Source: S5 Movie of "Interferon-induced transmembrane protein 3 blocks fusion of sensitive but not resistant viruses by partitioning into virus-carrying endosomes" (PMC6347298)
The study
The authors image single virus particles entering living human lung epithelial A549 cells that express fluorescently tagged IFITM3, an interferon-induced antiviral membrane protein found mainly on late endosomes and lysosomes. They compare viruses that are sensitive and resistant to IFITM3.

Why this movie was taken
It follows a single influenza pseudovirus (HIV-1 core carrying H1N1 A/WSN/33 HA and NA) in an A549 cell stably expressing IFITM3-imTFP1 (blue). The virus carries mCherry (red), free inside the particle, and YFP-Vpr (green), attached to the core; together they look yellow. If a fusion pore opens, red should be lost suddenly while green stays. Viruses were bound in the cold and entry was started with warm buffer. Single panel; Z-stacks were taken every 6–8 s (how they were projected for this movie is not stated). The printed clock (h:min:s) runs to about 1 h. Playback is slowed in places, so use the clock; white arrows were added by the authors. Scale bar 3.4 µm.

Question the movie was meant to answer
How does the virus particle move relative to the IFITM3 signal over time, and do its red and green signals change?

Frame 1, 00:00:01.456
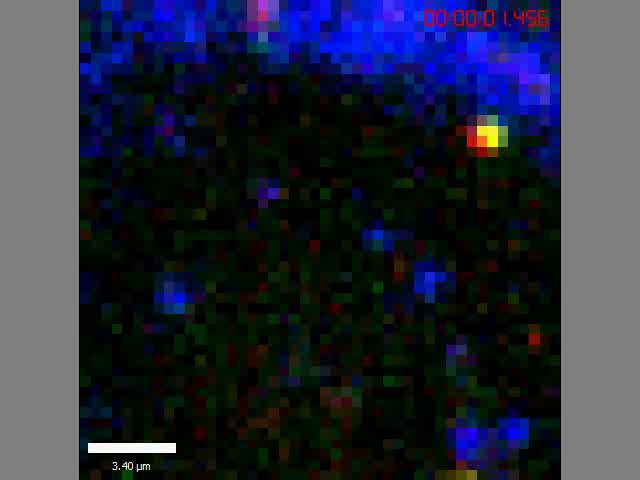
An A549 lung epithelial cell has just been warmed, releasing a cold-bound influenza pseudovirus to begin entry. Influenza HA normally binds sialic acid on the cell surface, the particle is endocytosed, and the endosome acidifies as it matures. Low pH refolds HA, which pulls the viral and endosomal membranes together, first into hemifusion and then a fusion pore. IFITM3 sits in late endosomal and lysosomal membranes and, in other work, blocks this route, probably by stiffening or reordering the membrane so that hemifusion does not progress to a pore. The particle reports its own fate: free mCherry would escape through a pore while YFP-Vpr stays with the core.

At this moment the virus is intact, since one compact particle carries strong mCherry and YFP-Vpr together. The slight offset between them probably reflects movement between channel exposures. The particle lies beside a dense IFITM3-rich region but does not clearly overlap it; at 1 s it is most likely still at the surface, though the frame cannot show depth. Elsewhere, IFITM3 marks separate puncta, probably individual endosomes or lysosomes, while the dense region could be clustered endolysosomes. The test is whether the virus reaches such a compartment, and whether it then keeps its mCherry.

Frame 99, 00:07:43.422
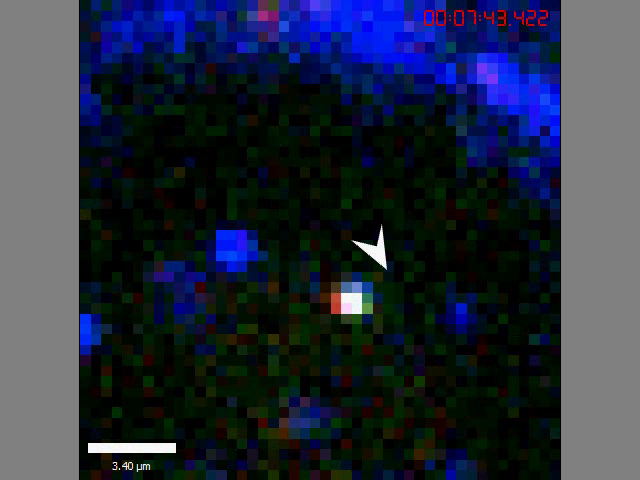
The virus has probably been endocytosed within the first two minutes, and from 6:43 it travels in a clearly IFITM3-bearing endosome without releasing its contents. From 0:13 to 1:07 it lies over the margin of the dense IFITM3 region. It then leaves fast, covering about 4 µm in 12 s and 3.5 µm in the next 18 s, and makes large back-and-forth excursions that carry it out of view at 2:19 and to the edge again at 3:31–4:01. Runs of 0.2–0.3 µm/s with reversals suit microtubule motors pulling an endosome, though no tracks are labelled.

A weak IFITM3 signal accompanies the virus from about 1:19. It was absent at 0:01, when YFP-Vpr was just as bright, so bleed-through alone is an unlikely cause. The signal becomes strong and lasting at 6:43, and the compartment and virus then move together by about 2 µm in each of two 24 s intervals, which argues against a chance crossing in depth. IFITM3 could have arrived by endosome fusion or by maturation of the virus's own endosome; the frames do not distinguish these.

At 6:55 mCherry lay beside YFP-Vpr, but it stayed compact and overlapped it again by 7:01–7:19. That fits movement between channel exposures, not a pore. Whether IFITM3 is blocking fusion, or HA has simply not been triggered, is still open.

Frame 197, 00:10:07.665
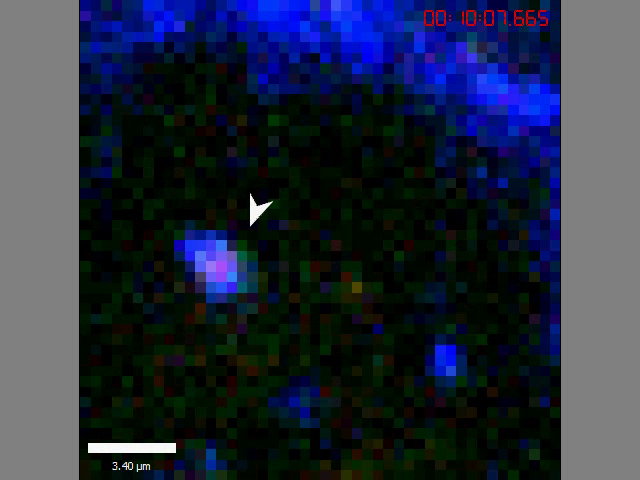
The virus-carrying endosome has met a second IFITM3-rich compartment and is probably docking or beginning to fuse with it, while the virus shows no sign of releasing its contents. The two were about 5 µm apart at 7:43, passed within about 2 µm at 8:13 without joining, stayed roughly 3–4 µm apart until 9:19, then closed to about 2.5 µm by 9:43. By 9:55 their IFITM3 signals join, and at 10:07 they still form one elongated structure with the virus inside its outline. Late endosomes often tether and fuse, but at this resolution touching or stacked compartments would look the same.

IFITM3 stayed with the virus before this contact, so the encounter adds to an existing IFITM3-bearing membrane. YFP-Vpr fell sharply at 8:07 while mCherry was still bright. mCherry then dimmed to about half and blurred at 8:13–8:25, and both were strong again by 8:55. Content lost through a pore would not return, and YFP-Vpr should have been spared, so movement out of focus is the likeliest cause, with some acid quenching of YFP possible. Both signals dim again from 10:01 to 10:07 but mCherry stays compact, so this is probably another depth shift.

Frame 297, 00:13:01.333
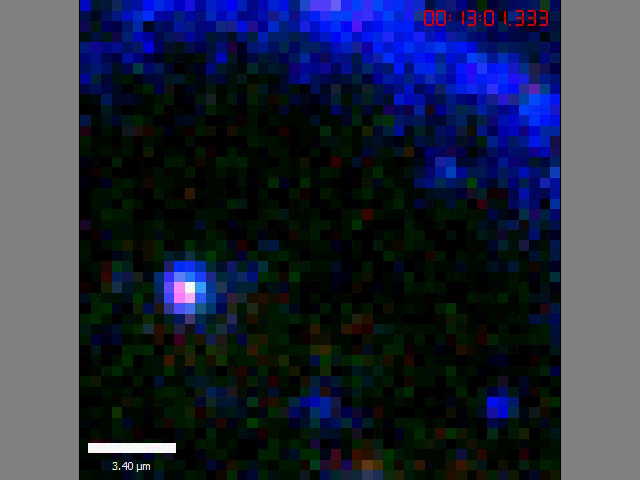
The virus stays inside an IFITM3-bearing compartment for these three minutes, with its contents apparently still enclosed. The joined structure, about twice as long as wide at first contact, becomes nearly round by 11:07–11:31, and two comparable compartments do not reappear. Its IFITM3 outline is about as large as the two former outlines together. That favours endosome fusion over a passing contact, although tight docking or stacking in depth would look similar. Transport has also slowed: net displacement is only about 1.5 µm, against earlier 2 µm moves in 24 s, so motor pulling is probably weak, balanced or interrupted by tethering.

The mCherry signal is bright again by 10:31 and remains compact. YFP-Vpr lags, still weak at 10:43–11:00, and recovers by 11:07, so the earlier dimming was not content release and was more likely a depth change than lasting acid quenching. At 12:07 both viral signals sit at one margin of the IFITM3 signal, but they overlap it again by 13:01, as expected from movement between exposures or within a large endosome. So far, residence with IFITM3 has not led to a detectable pore; whether IFITM3 is the cause cannot be judged from this particle alone.

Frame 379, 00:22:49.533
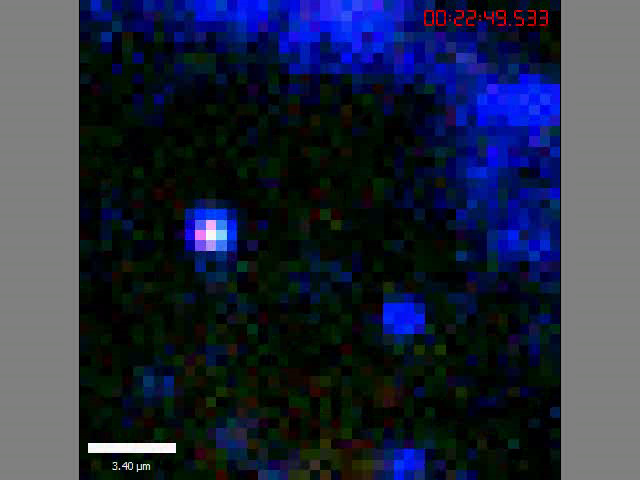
The virus stays confined in the same IFITM3-bearing compartment for almost ten more minutes, with no sign that a fusion pore has opened. mCherry is mostly compact and bright within or at the edge of the IFITM3 signal. Both viral signals nearly fade at 21:37, while IFITM3 stays strong, but mCherry is partly back by 21:55 and bright at 22:07, and YFP-Vpr recovers by 22:25. A pore would remove mCherry for good and spare YFP-Vpr, so the virus more likely moved briefly out of focus.

The endosome moves about 2.5 µm between 13:01 and 14:25 and then shuttles by up to roughly 2 µm, ending only about 2.4 µm from its 13:01 position. Reversals suit opposing kinesin and dynein pulls, though drift or tethering could contribute. A small IFITM3 compartment touches the endosome at about 13:43–14:01, parts by 14:13 and is no longer distinct nearby at 15:25, so this contact gives no clear merger.

Long residence makes an acidic late endosome or lysosome likely, but pH is not measured. HA and NA, but no M2 proton channel, are listed on this particle, so its interior may be protected even in an acidic lumen. Retained mCherry fits an IFITM3 block, but also untriggered or inactive HA.

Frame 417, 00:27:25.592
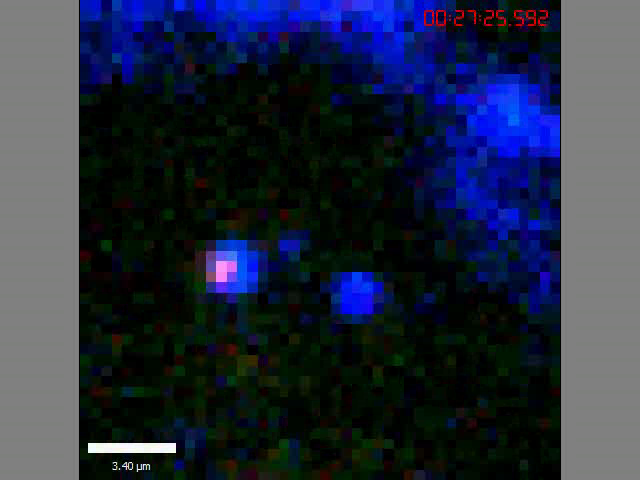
The virus is still held in its IFITM3-bearing endosome, which now moves more actively, and no fusion pore is evident. The endosome and a second IFITM3 compartment gradually draw closer, from about 8 to 5.5 µm apart by 26:01. The virus's endosome then backs away by roughly 2 µm, and by 27:25 it has returned about 3 µm, leaving them about 5 µm apart without contact. Such reversals suit competing microtubule motors, and the approach could precede another endosome encounter but does not guarantee one.

A faint, small IFITM3 punctum appears intermittently between them, at 26:01 right beside the virus's endosome. It may be a transport vesicle, but its identity and any fusion are unresolved.

At 26:43 mCherry, YFP-Vpr and IFITM3 are slightly offset from one another, probably by movement between exposures. By 27:25 mCherry remains compact while YFP-Vpr looks relatively weaker, the opposite of pore-driven mCherry loss. Partial acid quenching or depth could explain this, but one frame cannot decide.

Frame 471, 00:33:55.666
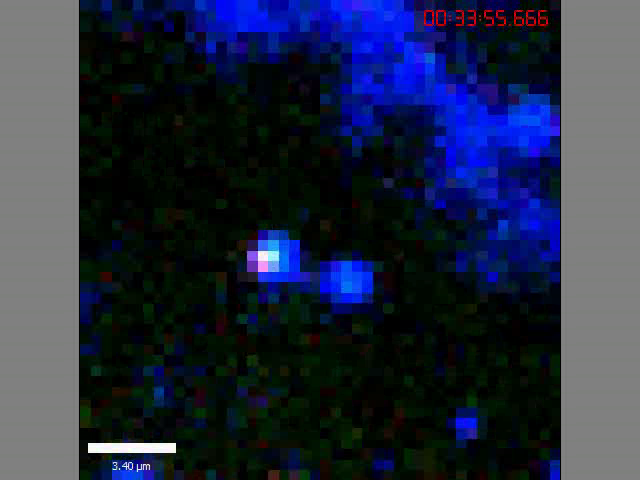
The virus is still enclosed, and its endosome is closing in again on the second IFITM3 compartment, probably to dock with it. The approach is not direct: the pair separates from about 5 to nearly 7 µm by 30:49, then narrows to roughly 4.4 µm by 31:43 and 3 µm by 33:55. After 31:43 the virus's endosome does most of the moving, at about 1 µm per minute net, slow compared with its earlier runs and consistent with interrupted motor transport.

The faint IFITM3 punctum lies against the virus's endosome at 28:25 and may have merged with it. At 33:55 weak IFITM3 signal bridges the two larger compartments. It could be a small vesicle, a membrane tubule or blurred light, so contact is not established.

mCherry stays compact and YFP-Vpr recovers by 28:25, so its dip at 27:25 was not lasting quenching. mCherry often sits on the same side of YFP-Vpr whichever way the endosome moves, so channel misalignment may contribute to offsets I earlier attributed to movement. There is still no pore signature.

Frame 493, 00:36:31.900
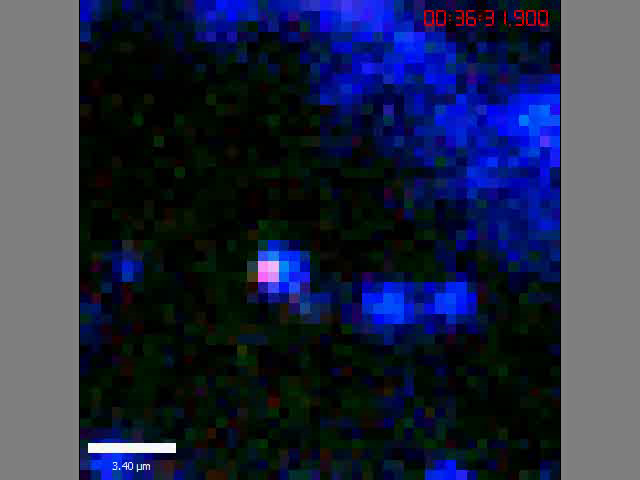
The expected docking does not happen: the virus's endosome stays about 3 µm from the second IFITM3 compartment until 34:37, and they then separate to nearly 5 µm by 35:37. The gap narrows again to about 4 µm, so my earlier "probably to dock" was premature. Proximity alone evidently does not commit these compartments to fusion, which normally also requires tethers and SNAREs.

A third IFITM3 compartment is in view by 35:37. It travels about 2 µm toward the second compartment between 36:01 and 36:31, fast enough for motor transport, and nearly touches it; merger is not shown.

The virus's endosome is often elongated, and at 36:31 a weak IFITM3 extension lies on the side facing the second compartment. This may be a tubule or a small attached vesicle. mCherry remains compact and bright throughout. YFP-Vpr looks weaker in the last frame, as it did briefly before, which again is not the pore signature. The virus therefore still appears unfused.

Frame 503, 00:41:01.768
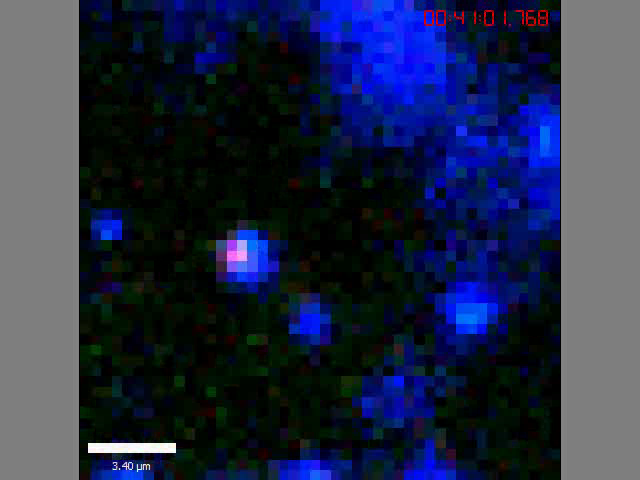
The virus remains locked in its IFITM3-bearing endosome, with no sign of a fusion pore, while neighbouring compartments meet and part without visibly merging. The third IFITM3 compartment leaves the second by 36:49, covering about 3 µm in 18 s, and returns about 2.5 µm within 12 s. The two then part again, from about 2.2 to 3.7 µm between centres at 37:13, and are back to about 2.3 µm at 37:32. Such fast reversals suit motors switching direction on microtubules, if it is the same compartment. By 41:01 the IFITM3 compartments are rearranged, but after 3.5 unsampled minutes I cannot say which is which. The small one about 3.5 µm from the virus may be new to this spot.

The virus's own endosome moves only about 1.5 µm net and looks rounder, without the weak extension, so that was probably transient.

YFP-Vpr is strong again from 36:49 to 37:32, ruling out lasting quenching at 36:31, then looks weaker at 41:01. mCherry stays compact throughout. Its offset from YFP-Vpr varies, so a fixed channel misalignment cannot explain all of it.

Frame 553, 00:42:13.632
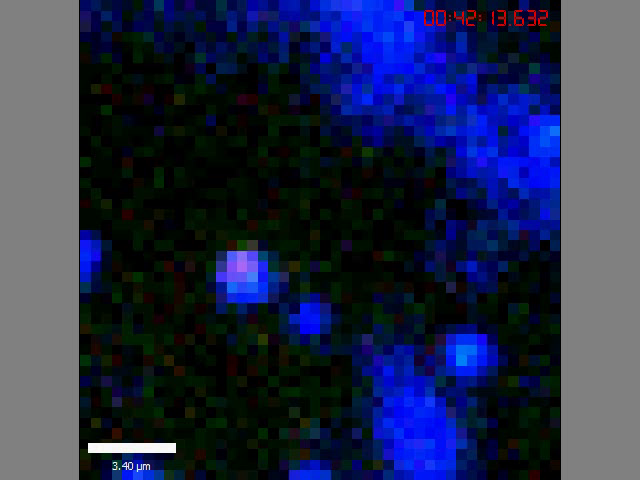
The virus stays in its IFITM3-bearing endosome, and a brief loss of brightness does not look like a fusion pore. mCherry and YFP-Vpr are both strong through 41:37. YFP-Vpr weakens by 41:49 and both are dim at 42:01, then both partly recover by 42:13. Content lost through a pore should not return to the same spot, and YFP-Vpr should have held steady. The small IFITM3 compartment nearby fades and recovers over the same period, so a shared shift in depth is the likeliest cause. mCherry is still below its earlier brightness, so later frames must show whether it recovers fully.

The virus's endosome moves only about 0.6 µm net, while the brighter compartment farther away shuttles by roughly 1.5 µm, probably on motors that switch direction. A broad IFITM3-rich region beside that compartment becomes much stronger from about 41:37. It may be clustered endolysosomes moving in or changing depth, but it does not reach the virus.

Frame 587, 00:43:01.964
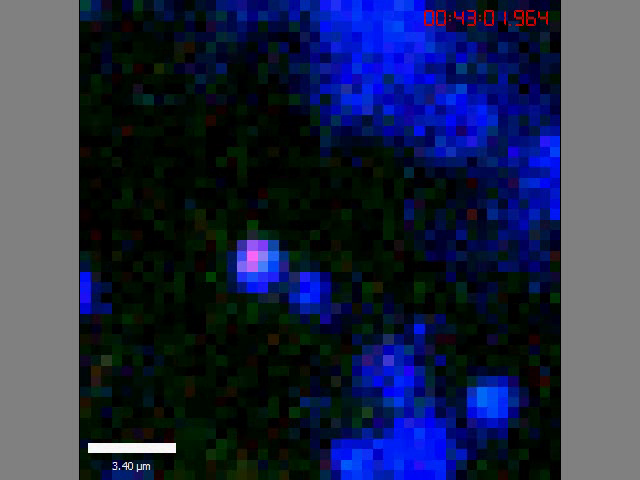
The virus's endosome makes close contact with the small IFITM3 compartment, but the two do not clearly merge, and the virus still keeps its contents. They are about 3 µm apart until 42:31. The virus's endosome then moves roughly 1 µm within 12 s, fast enough for motor transport, and by 42:43 their IFITM3 signals join. At 42:49 their centres are about 2 µm apart, yet by 43:01 they are again two distinct bodies with weaker signal between them. Brief tethering or a near pass fits best. A transient "kiss-and-run" fusion exchanging some membrane or contents is possible, but nothing here tracks such exchange.

mCherry is bright and compact again at 42:19, 42:43 and 43:01, so the dimming at 42:01 was not content release. YFP-Vpr recovers less consistently and looks weak at 43:01. Partial acid quenching, bleaching or depth could contribute, but this is the reverse of the pore signature. The brighter compartment moves about 2 µm farther away.

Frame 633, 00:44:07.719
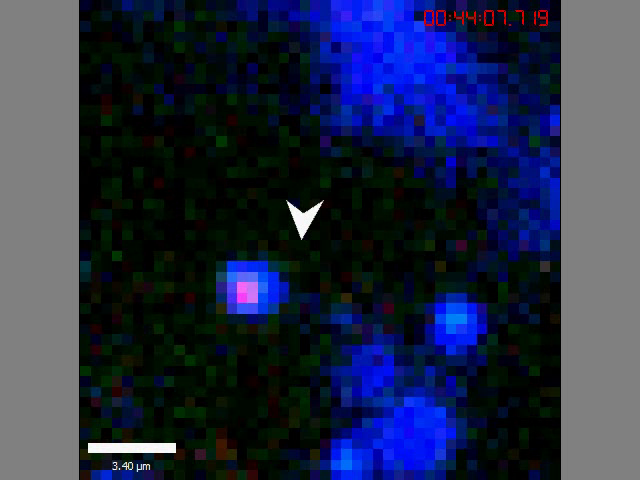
The virus's endosome now probably fuses with the small IFITM3 compartment. Their centres stay about 2 µm apart through 43:31, as they have since about 42:43. By 43:43 they form one slightly elongated IFITM3 body, which is rounder at 44:07, larger than the virus's endosome was before docking, and has no separate partner left. Nearly a minute of close contact, then abrupt joining and rounding, suits tethering followed by SNARE-driven membrane fusion, although stacking in depth could look the same. The contact at 43:01 was therefore more likely docking than the near pass I suggested.

The endosomes apparently merge, but the viral membrane shows no sign of doing so. mCherry remains compact, at one margin of the IFITM3 body at 43:55 and more central at 44:07. YFP-Vpr is strong at 43:13–43:31 and weaker afterwards, another fluctuation opposite to the pore signature. IFITM3 does not visibly prevent this joining. Other work, still a preprint, reports that IFITM3 binds endosomal SNAREs and hinders late endosome–late endosome fusion while leaving fusion with lysosomes possible [PMC12478428], so the partner could be lysosomal, but nothing here identifies it.

The brighter compartment moves roughly 3.5 µm, ending about 8 µm from the virus.

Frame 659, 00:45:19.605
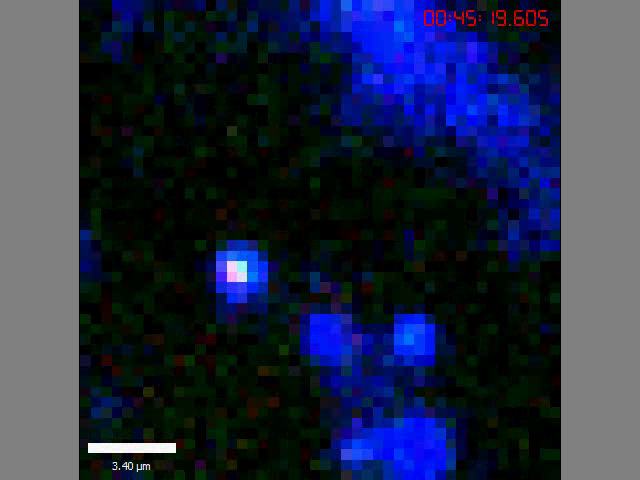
The joined endosome stays a single body, which strengthens the case that it fused with the small IFITM3 compartment at about 43:43. Over the next 72 s it remains compact and round, moves only about 0.8 µm net, and no comparable partner separates from it. A brief stacking in depth would probably have come apart by now, although stable docking is still possible.

The virus apparently remains intact inside this merged endosome. YFP-Vpr is strong again at 44:19, 44:25 and 45:19, so its weakening after the merger was not lasting quenching or loss of the core, and mCherry stays bright and compact throughout. If the merger delivered more acid or proteases, which is not measured here, it has not produced a detectable pore.

Nearby, a diffuse IFITM3 patch becomes a distinct compartment by 44:31, perhaps by endosome clustering or a depth change, and ends about 4 µm from the virus. The brighter compartment approaches it to about 3 µm at 44:55, but they remain separate.

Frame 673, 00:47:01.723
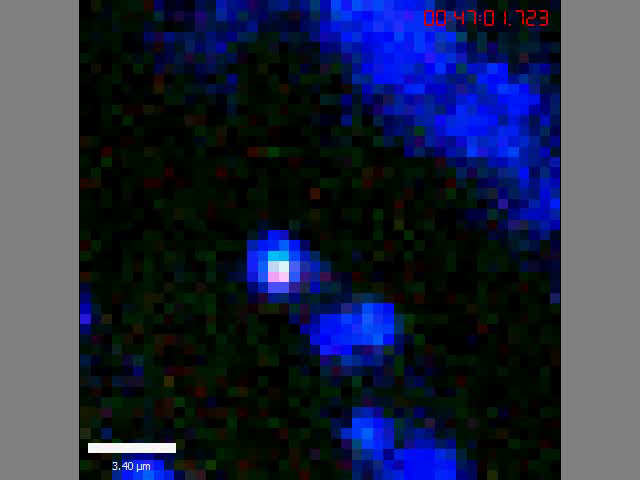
The virus's endosome stays put as a carrier of intact virus while its two IFITM3-bearing neighbours dock with each other, separate and dock again. The neighbours start about 3 µm apart, touch by 46:07 at about 2 µm between centres, show a gap again at 46:31, and by 47:01 form one elongated body. The earlier separation means that contact was probably reversible tethering. The latest joining could be fusion, but a lasting, rounded single body would be needed to support that.

The virus's endosome drifts about 1.4 µm net and ends roughly 3.5 µm from the nearer neighbour. Weak IFITM3 signal lies between them at 47:01, perhaps a small vesicle or tubule, but similar signal earlier did not lead to a merger.

mCherry remains compact and bright. YFP-Vpr is weak at 45:49 but strong again by 46:07, a reversible dip that is the opposite of the pore signature. Their slight offset changes direction after 46:31, which fits movement between exposures better than a fixed misalignment. There is still no pore signature, more than three minutes after the probable merger at 43:43.

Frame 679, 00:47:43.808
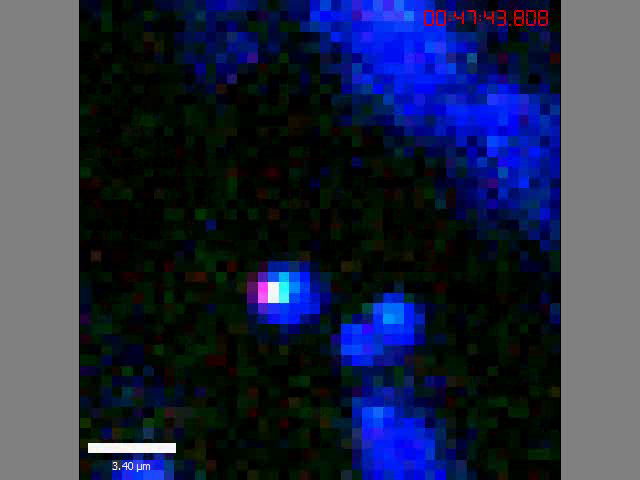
The two IFITM3-bearing neighbours are docked rather than fused. The elongated body they formed by 47:01 resolves into two lobes about 1.6 µm apart by 47:31, still joined by weaker IFITM3 signal at 47:43. This weakens the fusion possibility I raised: a completed merger would be expected to round up, as the virus's own endosome did after 43:43. Tethers can hold endosomes together without committing them to SNARE-driven fusion.

The virus's endosome stays single and compact. It moves only about 1.2 µm net, mostly before 47:31, and remains roughly 3–4 µm from the nearer lobe. The weak IFITM3 signal between them is gone by 47:19, so it made no lasting bridge.

mCherry and YFP-Vpr both remain bright. mCherry lies at one margin of the IFITM3 signal at 47:19, overlaps YFP-Vpr more fully at 47:31, then lies at a different margin at 47:43. Offsets of several hundred nanometres exceed the expected size of the virion, so they more likely reflect motion between exposures than separation of mCherry from the core. The virus still appears unfused.

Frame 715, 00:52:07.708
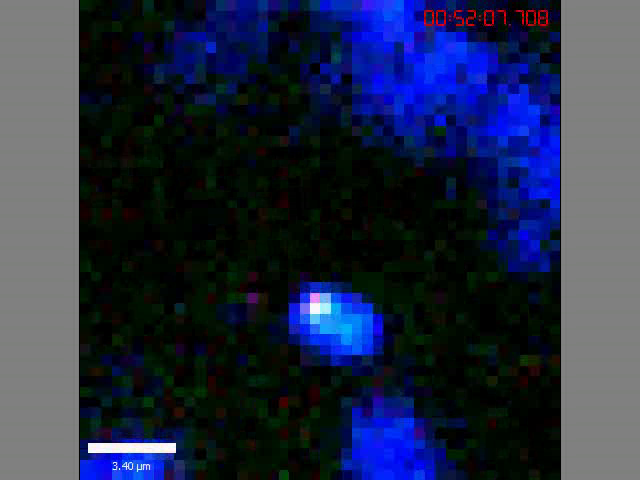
The two docked neighbours have probably fused, and the resulting body repeatedly touches the virus's endosome while the virus keeps its contents. The neighbours' two lobes become one body by 48:01 and a rounder one by 48:31. This body is single and round again at 51:19, even after being stretched at 50:37, when its far side reaches toward the larger IFITM3 region. Lasting rounding fits membrane fusion better than docking, although tight stacking in depth cannot be excluded.

The fused body also touches the larger IFITM3 region at 49:13–49:55 and then comes away. It stays about 2.5–3 µm from the virus's endosome until 49:55. Their IFITM3 signals join from 50:07 to 51:07, with centres about 2 µm apart, before a gap returns by 51:19, so this was probably reversible tethering. By 52:07 the two form one elongated structure with centres about 1.7 µm apart; docking, early fusion or overlap in depth all remain possible.

mCherry is compact, and at 52:07 it lies at one end beside YFP-Vpr. YFP-Vpr is weak at 48:31 and 50:25–50:37 but recovers between and afterwards. The YFP-channel signal across the partner is more likely IFITM3-imTFP1 bleed-through than spreading Vpr, since compartments without virus show it too. No pore signature appears.

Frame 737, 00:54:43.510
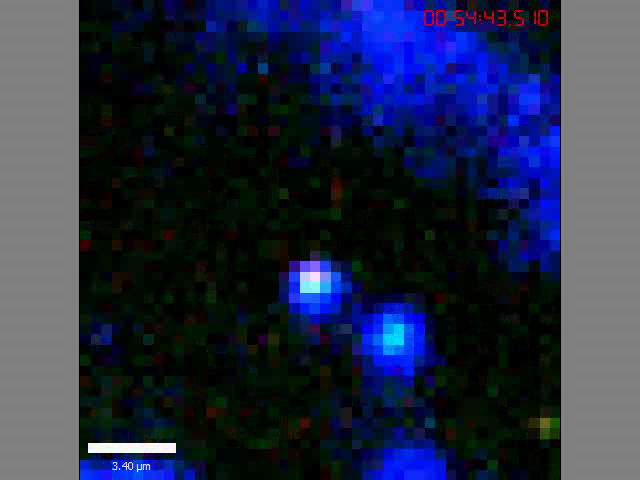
The virus's endosome and its neighbour come apart again, so the contact at 52:07 was reversible tethering or overlap in depth, not the start of a fusion. Their centres separate from about 1.5 to 3 µm within 24 s and to nearly 4 µm by 52:49. They close to about 2.4 µm at 54:13, with IFITM3 signal touching, and by 54:43 are about 3.6 µm apart. Both stay round and distinct, which fits repeated weak tethering opposed by motor pulls.

The virus stays with its own endosome through each parting, and mCherry remains compact and bright. Its position at the compartment's margin changes between samples, probably from virus or endosome movement between exposures. YFP-Vpr is weaker at 52:49 but recovers. The partner's stronger bleed-through-like signal lacks mCherry, so it does not show Vpr transfer. No pore is evident.

A faint spot with both viral signals appears away from these endosomes by 54:13 and persists, possibly another pseudovirus, without clear IFITM3.

